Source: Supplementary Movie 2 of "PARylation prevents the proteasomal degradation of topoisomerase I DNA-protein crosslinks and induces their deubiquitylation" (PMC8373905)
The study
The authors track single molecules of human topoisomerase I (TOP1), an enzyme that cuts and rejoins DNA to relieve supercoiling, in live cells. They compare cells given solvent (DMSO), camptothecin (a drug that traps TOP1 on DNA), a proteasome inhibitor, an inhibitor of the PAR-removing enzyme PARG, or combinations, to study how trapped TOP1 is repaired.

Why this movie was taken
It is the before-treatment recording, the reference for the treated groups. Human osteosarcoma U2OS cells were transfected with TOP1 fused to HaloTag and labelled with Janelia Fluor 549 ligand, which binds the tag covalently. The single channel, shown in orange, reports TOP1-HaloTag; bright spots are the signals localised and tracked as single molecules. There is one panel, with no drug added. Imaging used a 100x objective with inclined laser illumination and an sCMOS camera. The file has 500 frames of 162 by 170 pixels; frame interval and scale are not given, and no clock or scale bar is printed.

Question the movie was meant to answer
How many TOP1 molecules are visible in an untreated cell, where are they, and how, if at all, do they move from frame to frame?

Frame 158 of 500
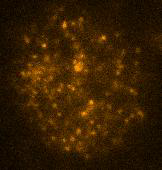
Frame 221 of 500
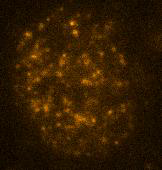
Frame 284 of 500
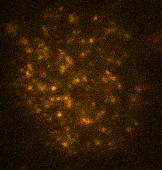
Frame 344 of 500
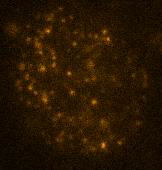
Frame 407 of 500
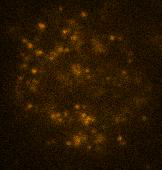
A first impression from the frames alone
One TOP1 position holds for about 200 frames without drug, then disappears in one step. Seen: a small spot is at essentially the same place in nearly every sampled frame from the 220s to 400 and absent at 407; the earlier note records a one-step loss. Only about a seventh of spots match in place after forty frames, so this is an extreme outlier. Established: uninhibited TOP1 cleavage complexes are normally short-lived. Inference: it could be a spontaneously trapped TOP1 on damaged DNA, non-covalent binding to immobile chromatin, or a stuck dye or fluorophore. A trapped minority before treatment would matter for a baseline movie.

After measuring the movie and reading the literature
TOP1 spot lasting four seconds is ordinary
One glowing spot of the DNA-untangling enzyme TOP1 stays put for about four seconds in an undrugged cell and goes out in one frame, but 18 other positions in that cell last at least half as long, and why the light went out cannot be told.

TOP1 meets DNA briefly, cuts, lets it rotate and reseals it. A molecule that stays put in an undrugged cell could be a spontaneously trapped enzyme, and the first reader singled out one spot as such an outlier. The controls that would name the cause, catalytically dead TOP1 and Halo alone, are not among the movies, so the cause stays untested.

The spot is real. Near pixel (29,87), at the crowded left edge of the nucleus, one position is occupied from frame 205 to 406 in 99% of frames and falls to background in a single frame. Drift is small, and scrambled detections leave no long tracks. Its brightness is uneven, with short bright episodes at 348-351 and 386-390, and another spot sat two pixels away until frame 197. One molecule is likely, not proved.

It is not an outlier. In this one cell 19 positions last at least 100 frames and six at least 200. Of 16 positions of 100+ frames that ended, nine went out within two frames. In five of 28 endings of shorter and longer tracks the site stayed bright, so the linker also makes false endings.

The films run ten seconds, about 20 ms per frame, so the event lasts about four seconds. Why it ended is open. Nuclear light decays with a constant near 400 frames, whereas old positions last about 117 more (70-186). That speaks against bleaching alone, but the CPT cell shows the same gap, 485 against 196, though TOP1 should be trapped there. Focal exit and linking losses may fill it.

The measurement does find trapping: tracks of 200+ frames per thousand detections are 0.15 here, 1.35 under CPT and 1.48 under CPT plus PARG inhibitor, one cell each. DMSO gives 0.13, but that cell bleached almost three times faster, so it is not a matched control. Jitter cannot separate bound TOP1 from stuck dye, and co-movement with neighbours was not shown.

The source paper plots the slow share: 4120 of 19120 untreated jumps lie below 0.1 um, 21% against 55.6% under CPT. I found no dwell times in it. Its Supplementary Fig. 2h shows TOP1 in chromatin without drug. A FRAP study reports 1-2% immobile TOP1 without CPT and 25-30% with it.

My reading is TOP1 bound to slow nuclear structure for at least four seconds, chemistry unknown. What is left as new is one single-spot example of a minority already known.

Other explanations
1. Spontaneously trapped covalent TOP1. For: duration, and CPT multiplies such tracks. Against: nothing separates covalent from non-covalent binding; Supplementary Fig. 2h shows TOP1 in the chromatin fraction without CPT, so no trapping is needed. About 8% as the specific cause; not excluded.
2. Repeated occupancy or a small cluster. For: varying level, and a spot 2 px away shortly before. Against: 99% occupancy and one-frame loss to zero. About 10%.
3. Stuck dye or fluorophore. For: inserted fixed spots give mean-squared displacement 0.35 px2 at lag 1 and 0.71 at lag 40 (largest 1.64), target 0.35 and 0.90, so jitter does not exclude it; co-movement was not shown. Against: it appears mid-movie inside the nucleus, and the class of such tracks is larger in the CPT cell, which does not test this one spot. About 6%.
4. Hot pixel, splice or linking artefact. Against: width about 1.5 px, no repeated frames, real onset and loss, empty shifted null. Below 1%. Such artefacts do exist in Movie 1.

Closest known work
Nearest: PMC13221645 (opened at passages). FRAP of EGFP-TOP1 without CPT: 98-99% mobile, about 1-2% immobile; about 25-30% immobile with CPT. Same: a small immobile TOP1 minority before drug, larger with CPT. Differs: ensemble recovery over 60 s in HCT116. Left as new: only a single-spot view of such a minority, with a lower bound of about 4 s on one event.
PMC8373905, the source (opened): short jumps plotted, no dwell times.
PMC10319438 (opened at passages): HaloTag repair factors in U2OS; a few molecules stay for the whole recording (MDC1 3% beyond 22 s), bleaching and focal drift shorten times, and free Halo-NLS still scores 16% bound.
PMC8661406 and PMC6009676 (opened; no match to the words searched).

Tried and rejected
Co-movement with nine other long-lived spots in 10-frame means: x correlations -0.7 to +0.75 with no order by distance, y mostly near zero or negative; no chromatin co-movement is claimed. Jitter as a test for stuck dye: overlaps with inserted fixed spots. Level counting for one molecule: several levels. My first statement that bleaching alone set the ending was withdrawn: light decays near 400 frames here, slower than positions are lost. DMSO as a matched control: its light decays near 140 frames and positions last 78 more (60-101), so the equal long-track rate is not a matched comparison. A first bleaching fit failed with an error and was replaced. Searches for single-molecule TOP1 dwell times found none beyond the source; a classic topoisomerase FRAP paper was not retrieved.

